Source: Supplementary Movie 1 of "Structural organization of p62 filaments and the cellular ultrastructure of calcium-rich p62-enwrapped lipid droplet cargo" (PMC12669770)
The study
The authors examine how the human selective autophagy receptor p62/SQSTM1 is organised, using purified protein and cells. In one part they image purified p62 filaments by single-particle fluorescence and electron microscopy, alone and with binding partners (LC3b, linear tetra-ubiquitin).

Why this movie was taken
It is the p62-only condition, with no LC3b or ubiquitin added. There are no cells: full-length p62 was made in E. coli, its tags were cleaved off to allow filaments to form, and the filaments were labelled on lysines with multiple Cy5 dyes. They were diluted to a few nM and imaged near the cover slip by total internal reflection fluorescence (TIRF). Single panel, greyscale, red channel (639 nm laser): brighter signal reports Cy5-labelled p62. Exposure 50 ms, 20 frames per second, 200 frames, so about 10 s. Scale bar 1 µm. No clock is printed.

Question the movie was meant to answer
What do labelled p62 filaments on their own look like near the cover slip, and how do they behave over time?

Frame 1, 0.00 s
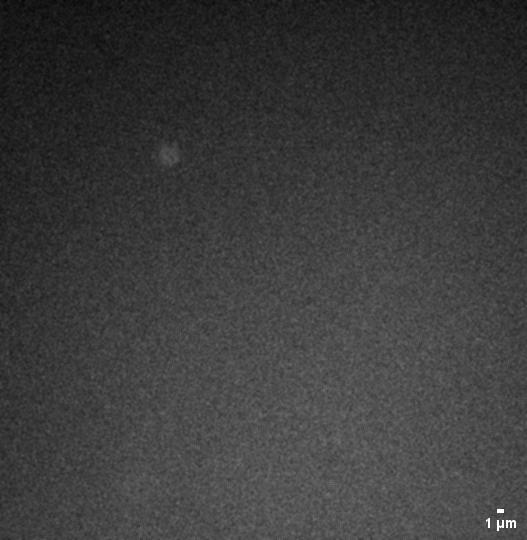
P62 is a scaffold that links cargo to the autophagy machinery. From other work, its N-terminal PB1 domain binds the next p62 head to tail through opposite charged faces, building helical filaments. The LIR motif, which binds LC3 on the forming autophagosome, and the C-terminal UBA domain, which binds ubiquitin on cargo, are repeated along the polymer, so many weak contacts add up to firm binding. In cells, ubiquitin chains can crosslink p62 into condensates. Here neither partner is present, so the movie tests what p62 does through its own contacts: whether filaments stay separate, cluster, settle on the glass or drift in solution.

At the start, p62 is sparse: one Cy5-p62 particle stands clear of a diffuse haze, as expected at a few nanomolar, and no network or large condensate is evident. The particle spreads over roughly 3 µm, with soft edges and a faintly uneven centre. That is far wider than a single filament, and no rod shape is resolved, so it is probably a filament or small cluster blurred by lying out of focus or moving during the exposure. A loose aggregate is also possible. The haze may include unresolved p62 above the focal plane, but one frame cannot show whether this particle is mobile.

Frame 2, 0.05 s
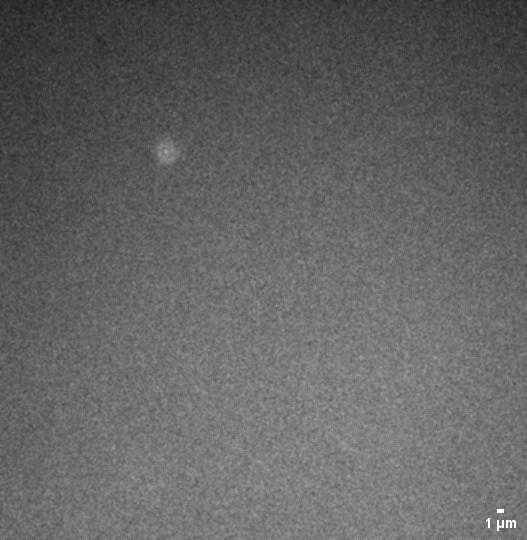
The p62 particle is probably free in solution rather than held on the glass: its centre shifts by roughly 0.5 µm in 50 ms. A single step cannot separate Brownian motion from flow. If it is thermal, however, a step this size fits an object with a hydrodynamic radius of very roughly 100-200 nm, plausible for a p62 filament or small cluster and too fast for a solid 3 µm aggregate.

The particle's signal now has a brighter centre inside a faint, roughly round halo, the pattern expected from a compact emitter out of focus. This weakens the earlier loose-aggregate reading: the 3 µm width probably reflects defocus, not p62's real size.

The haze and the particle brighten together across the whole field, which p62 could not do by assembling or arriving within 50 ms, so this is most likely the illumination coming up to full strength. No second filament or contact is resolved.

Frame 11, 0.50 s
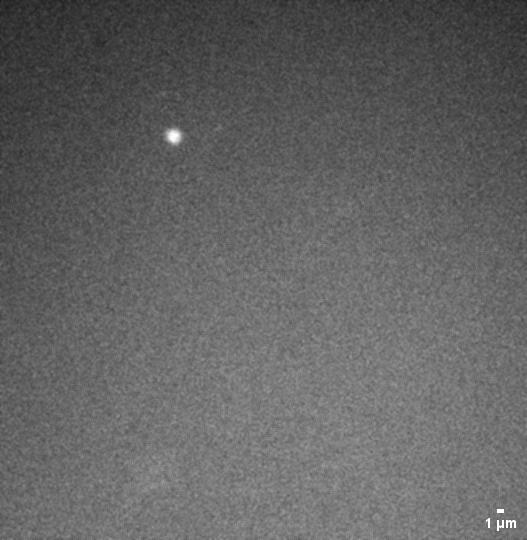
The p62 particle is still diffusing freely and has moved toward the focal plane near the glass, so the Cy5 brightening most likely reflects depth rather than added p62. Its signal first spreads into a faint ring, the mark of defocus, then condenses into a bright spot by about 0.3 s. This strengthens the reading of a compact object. Lateral motion is uneven: a step of about 1 µm, then only a few tenths of a micrometre per frame, then nearly 1 µm in the last 0.1 s. That favours Brownian motion over steady flow. The renewed movement and broader spot argue against lasting attachment to the glass.

Near focus the particle is briefly elongated, about 2 µm long, then round, then elongated again. A tumbling filament or small bundle would do this, but movement during the 50 ms exposure could too.

A faint, broad blur far from it is probably a second p62 particle out of focus. The two make no contact.

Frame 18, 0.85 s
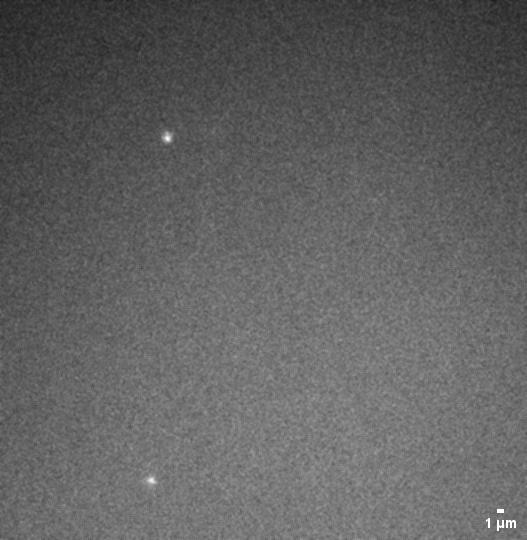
The blur far from the first particle is almost certainly a second p62 object, now diffusing into the focal layer near the glass. Its broad signal becomes a ring about 3-4 µm wide at 0.70 s and a compact spot by 0.75 s, the same defocus sequence as the first. It arrived by moving in depth, since assembly would not produce a ring. It is dimmer, so it probably carries fewer Cy5-p62 subunits, although depth matters too. It stretches briefly at 0.80 s, consistent with tumbling or motion blur.

The first particle takes steps of up to about 1 µm per frame but reverses direction and ends only about 1 µm from where it began, stronger support for diffusion over flow. Its signal falls, recovers and falls again, which fits changing depth or orientation better than bleaching or subunit loss. Its smaller last step is too brief to show attachment.

A faint spot about 7 µm from it at 0.55 s, gone by 0.60 s, may be a smaller p62 assembly. The two bright particles remain well apart, with no clustering.

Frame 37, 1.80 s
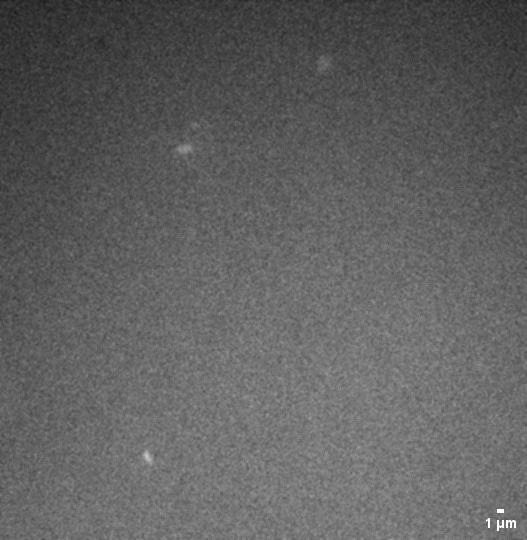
The p62 objects are still drifting independently rather than settling on the glass or joining up. The first moves about 2.5 µm by 1.00 s, then doubles back, ending about 3 µm from its start. The second also travels about 3 µm, but in another direction, so a shared flow is unlikely. These displacements still fit a hydrodynamic radius near 100 nm.

Both fade and recover: the second blurs to a disc, sharpens, dims and brightens again, which fits movement in depth better than bleaching or subunit loss.

The first appears two-lobed at 1.15 s, its lobes roughly 1 µm apart. It could be a long filament or two linked assemblies, but motion during exposure is as likely. The second elongates along two quite different axes. I earlier favoured tumbling, but a short filament would reorient within milliseconds and average to round, so elongation needs a longer filament, motion blur or defocus.

A third, out-of-focus p62 object drifts in by 1.65 s, far from the others, and a fainter patch lies about 4 µm from the first, without visible contact.

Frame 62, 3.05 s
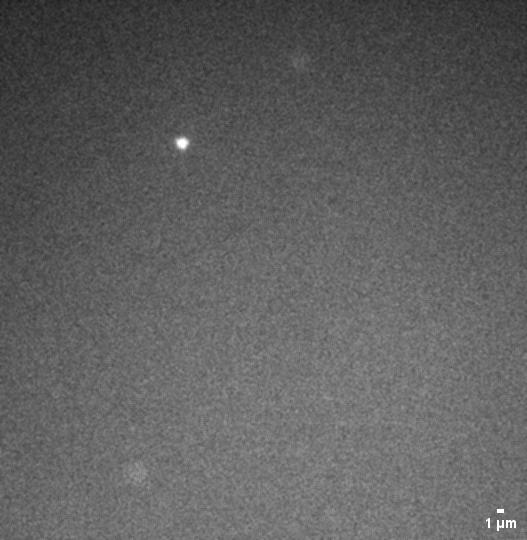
The first p62 object keeps diffusing in depth, and its brightening fits a pass through the focal layer rather than growth. It sharpens at 2.00 s and is very bright by 2.40 s, but its total Cy5 signal then is about what it gave at 0.50 and 1.20 s, as far as the clipped display allows. It is a broad, dim disc at 2.45 s and bright again at 2.50 s, too fast for subunits to leave and rejoin. Nothing here calls for fusion.

The first object also moves less between views, from nearly 2 µm per 0.2 s to about 0.5 µm. It still covers about 1.3 µm in a single 50 ms interval near 2.60 s, and a slow stretch this short is within chance for free diffusion, so drag near the wall or contact with the glass need not be invoked.

At 2.65 s it is elongated, then round again by 2.80 s. It shifts 0.6-0.9 µm in the frames on either side, so movement during the exposure can explain the shape; a reorienting filament remains possible.

A faint, smaller p62 object passes 5-9 µm away at 2.55-2.75 s without contact. The second main object blurs, sharpens and ends as a disc. The third disappears for about half a second, then returns and lies about 3 µm from where it was lost.

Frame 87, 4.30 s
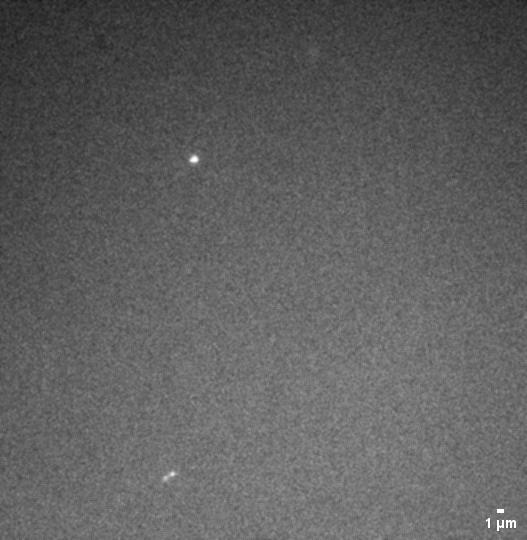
Both main p62 objects show elongated and two-lobed forms as they pass through focus, but diffusion during the 50 ms exposure could produce many of these shapes. The second turns from a wide blur into a streak at 4.10 s, then two joined spots roughly 1.1 µm apart at 4.30 s. The first elongates at 3.25 s and shows two lobes 0.8-1.0 µm apart at 3.40 and 3.45 s, on clearly different axes only 50 ms apart.

Particles this mobile travel about 0.6-0.9 µm per exposure. An uneven random path of that length can leave a streak or two spots about 0.6-1.1 µm apart, even from a compact particle. A straight, thin 1 µm filament should reorient within a few hundredths of a second, so one exposure would smear it too. A curved or unevenly labelled filament, or filaments stuck together, remains possible, but the images cannot tell these apart.

Mobility does not settle it either: a thin filament nearly 1 µm long and a compact cluster about 0.2 µm across would both have a hydrodynamic radius near 100 nm.

The first object still moves 0.6-1.6 µm between observations and ends about 3 µm away, arguing against lasting attachment. The second drifts nearly 5 µm, the third fades and faintly returns, and none meet.

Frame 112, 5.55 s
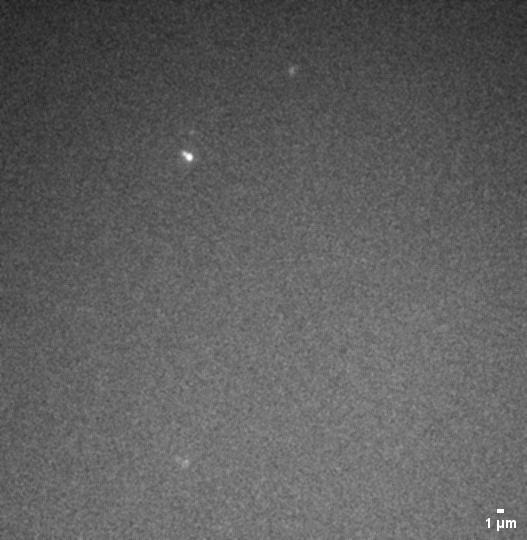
The p62 objects keep changing apparent shape and depth while diffusing. The third, sharpening from a blur, resolves into two faint spots about 1 µm apart at 5.35 s, as the other two did earlier. The first shows two lobes 1.0-1.2 µm apart in two consecutive frames, 4.60 and 4.65 s, on fairly similar axes. That repeat is the better hint so far of a truly extended filament or linked pair, since motion blur need not repeat itself, but it is round again by 4.70 s. It is elongated at 4.90 s, nearly round at 5.35 s and two-lobed on another axis at 5.55 s. Reorienting, flexing or simple movement during the exposure could each give this sequence, and the unequal lobes may only mean that it dwelt longer in one place.

The first object's Cy5 signal falls to less than half around 4.85-4.95 s and is fully back by 5.00 s, then dips twice more before 5.50 s. Swings this fast fit movement in depth and are too quick for p62 to be lost and replaced. It jumps over 2 µm and then back, ending only about 1 µm away, as free diffusion allows.

The second nearly vanishes before returning. A faint spot about 3.5 µm from the first at 5.50-5.60 s may be a smaller p62 assembly. No objects visibly join.

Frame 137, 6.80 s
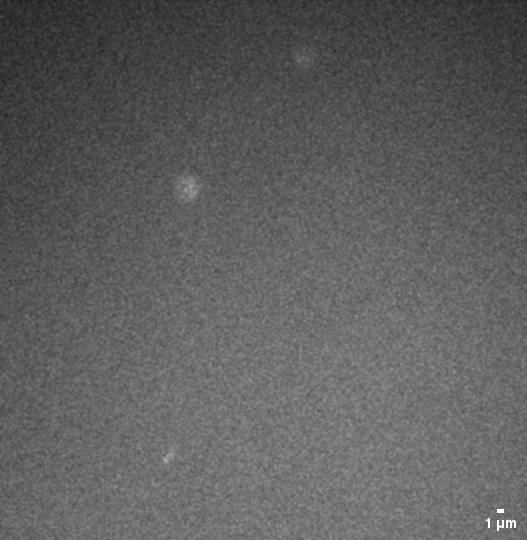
The first p62 object leaves the focal layer after staying sharp in nearly every view for about a second, while moving several micrometres sideways, so it was not held on the glass. Its outline changes through that second, two-lobed at 5.55 s, elongated on other axes at 5.95 and 6.40 s, curved at 6.10 and 6.45 s, and compact between. A flexing or reorienting assembly would do this, but so would an irregular Brownian path within each exposure.

Between 6.60 and 6.80 s its signal spreads into a faint disc about 4 µm wide. Dispersing filaments should separate unevenly, and the disc's total Cy5 signal is no lower than the sharp spot's, so defocus is the better reading. A shift of 1-2 µm in depth fits its lateral steps of 0.6-2 µm.

Such a spread in depth with little loss of light is not what a thin evanescent layer alone would give, so some illumination probably reaches further from the glass. Focus may therefore matter more than closeness to the glass for how bright p62 looks here.

The nearer dim p62 object sharpens, disappears and returns as a ring, while the distant one blurs, then refocuses into a streak about 1-2 µm long. The faint neighbour is lost by 5.75 s. No objects visibly join.

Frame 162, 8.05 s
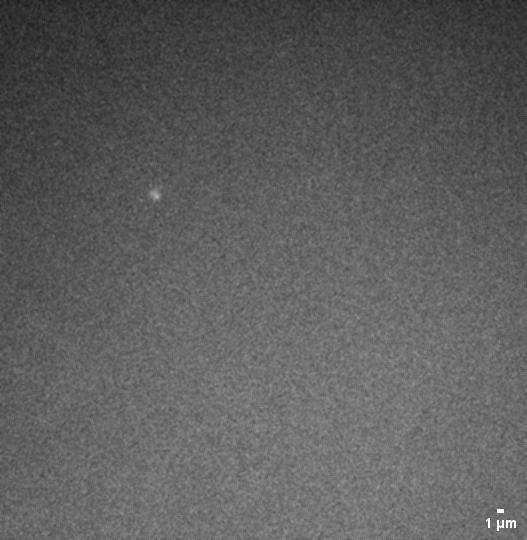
Three p62 objects keep diffusing independently, and the first shows again how quickly depth alters its signal. Its disc resolves at 7.00 s into a ring about 4 µm wide around a central spot, then condenses within 0.2 s into a bright point. An expanding or dispersing assembly could not do that, so defocus is confirmed.

Between 7.20 and 7.65 s the object stays bright and shifts only about 0.5-0.9 µm between views, then moves more than 2 µm in 0.2 s. Free diffusion produces slow stretches this short by chance, so this is not evidence of drag or contact with the glass. It ends about 5 µm from its start, so nothing holds it.

Its brightest views are mostly round or mildly elongated. As it dims at 7.80-7.85 s its signal breaks into a broad streak with two spots over 1 µm apart, then gathers again by 7.95 s. Defocus together with movement can therefore create lobes, which weakens lobes as a measure of filament length.

The distant object sharpens near 7.20 s, blurs and refocuses by 7.60 s. The nearer one returns as a small spot at 7.35 s and stays visible to 7.65 s. Both are undetectable by 8.05 s, probably out of focus, though bleaching is possible. No objects meet.

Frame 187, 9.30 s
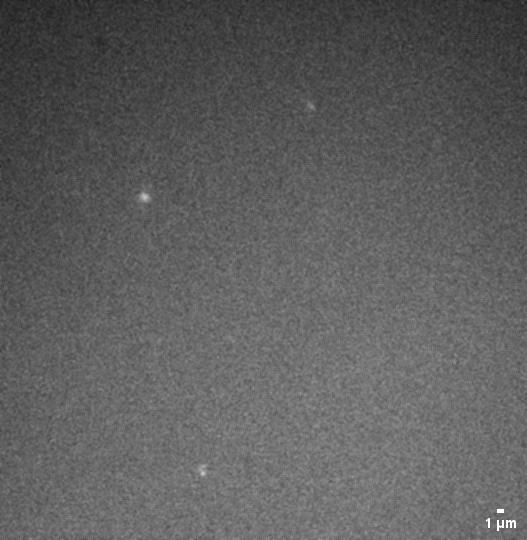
The p62 objects keep exchanging between the focal layer and deeper solution, and still none settles or joins another. The first fades to a blur by 8.45 s, almost vanishes at 8.70 s, then recovers to a bright spot by 9.10 s and brighter still at 9.25 s. It can be followed nearly continuously through the fade, so bleaching or disassembly is not the cause.

Its smallest shifts, about 0.3-0.4 µm, come both as it blurs (8.25-8.45 s) and while it is sharp (9.10-9.30 s). Short steps therefore do not go with any one depth, as chance diffusion predicts.

Farther off, a ring at 8.90 s and a spot at 9.10 s are probably two different p62 assemblies rather than one that jumped 4 µm: at 9.00-9.05 s two faint objects are visible together, about 3.6 µm apart. The upper one then fades and the lower one stays, with no contact seen. Another p62 object enters focus far from these and shows two spots about 1 µm apart at 9.30 s, fitting an extended filament or linked pair, though defocus or motion could mimic this. Whether these are earlier objects returning is unclear.

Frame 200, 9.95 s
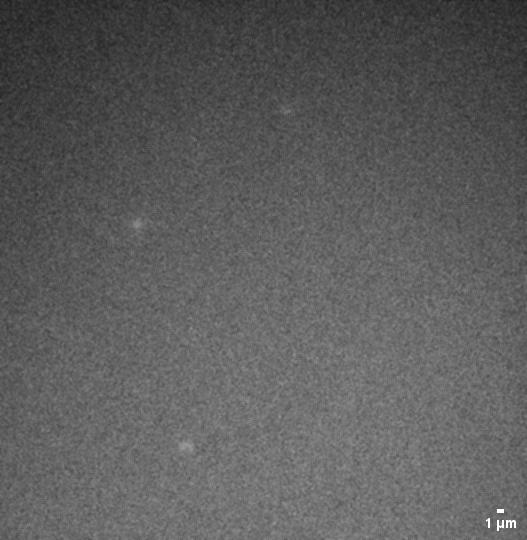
At the end of the ten seconds, p62 alone still behaves as separate, freely diffusing assemblies. The first object blurs and dims, the lower one stays sharp for nearly half a second and then alternates between blur and focus, and the third fades and returns, as movement in depth would produce. Over 0.65 s they travel about 3.5-4 µm each, the first and lower ones in widely different directions, which again argues against flow.

Taken over the whole recording, the brightest object diffuses at about 2-2.5 µm²/s, giving a hydrodynamic radius near 100 nm. The dimmer ones diffuse faster, about 2.5-4 µm²/s or 55-90 nm, as expected if they contain fewer subunits. Single thin filaments roughly 0.4-0.9 µm long would fit, but so would compact clusters 0.1-0.2 µm across. The lower object, two-lobed at 9.30 s, is compact by 9.40 s and elongated on other axes later, so it may be reorienting or blurred by motion.

No lasting attachment to the glass or joining is visible. At this sparseness, however, encounters should take minutes, so ten seconds without clustering says little about p62's self-affinity.

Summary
P62 subunits join through their PB1 domains into helical filaments that display many LIR and UBA sites, allowing weak contacts to add up; this is known from other work [PMC5830917, PMC6978347]. Here, without LC3b or ubiquitin, p62 appeared as a few separate assemblies diffusing in solution. One blurred object was present at 0.00 s, and a second came into focus by 0.75-0.85 s. A third was visible by 1.65 s, and small faint ones passed by at times. They moved independently and reversed direction, which favours Brownian motion over flow. The brightest diffused at about 2-2.5 µm²/s and dimmer ones at about 2.5-4 µm²/s, giving hydrodynamic radii of roughly 55-110 nm. Their Cy5 signal repeatedly passed between compact spots and wide discs or rings, as at 6.60-7.20 s, because they moved in depth; the disc kept as much total signal as the spot, so this was not assembly or disassembly. In focus, some looked compact, elongated or two-lobed (3.45, 4.30, 5.55 and 9.30 s), shapes that movement during the exposure can largely mimic. Through 9.95 s, no lasting attachment, joining or large condensate was visible, though some objects left focus and their identity on return is uncertain.

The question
The movie answers this partly. p62 alone looks like sparse, mobile assemblies near or below the resolution limit, occasionally appearing extended to about 1 µm, as at 4.30 and 4.60-4.65 s. Their behaviour is clearer than their structure: they diffuse laterally and in depth, shown by the changing positions at 0.85, 4.30 and 9.95 s and by the defocused disc at 6.80 s that condensed by 7.20 s. No frame resolves a single filament, so length, flexibility and filament number remain uncertain; a thin filament of 0.4-0.9 µm and a compact cluster of 0.1-0.2 µm would diffuse alike. Ten seconds with so few objects cannot show that p62 filaments never cluster. By contrast, the same study's ubiquitin movie shows an irregular mass about 7 µm across that hardly moves sideways, so nothing like a condensate is present here.

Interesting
First, two spots about 0.8-1.2 µm apart appeared in several objects, once in two consecutive frames (4.60-4.65 s). They could be an unevenly labelled or bent filament, or two linked filaments. My confidence is low, because a compact particle this mobile can leave similar lobes within one 50 ms exposure. Much shorter exposures and electron microscopy of the same sample would test this.

Second, the first object, if it is the same one throughout, regained brightness by 9.10-9.25 s despite nanomolar dilution. Its subunits may therefore leave slowly, perhaps because each PB1 domain has two neighbours. I am moderately confident that it did not fall apart within ten seconds, but not about the rate, and partial bleaching cannot be excluded. Intensity of tethered filaments followed for hours after dilution, with PB1 mutants, would measure it.

Third, no object visibly stayed on the glass, and even the slowest stretches were no slower than chance diffusion gives. p62 may adhere weakly, or the glass may be well passivated. I am fairly confident about the lack of lasting attachment, but not its cause. Comparing bare, passivated and ubiquitin- or LC3b-coated glass would separate these.

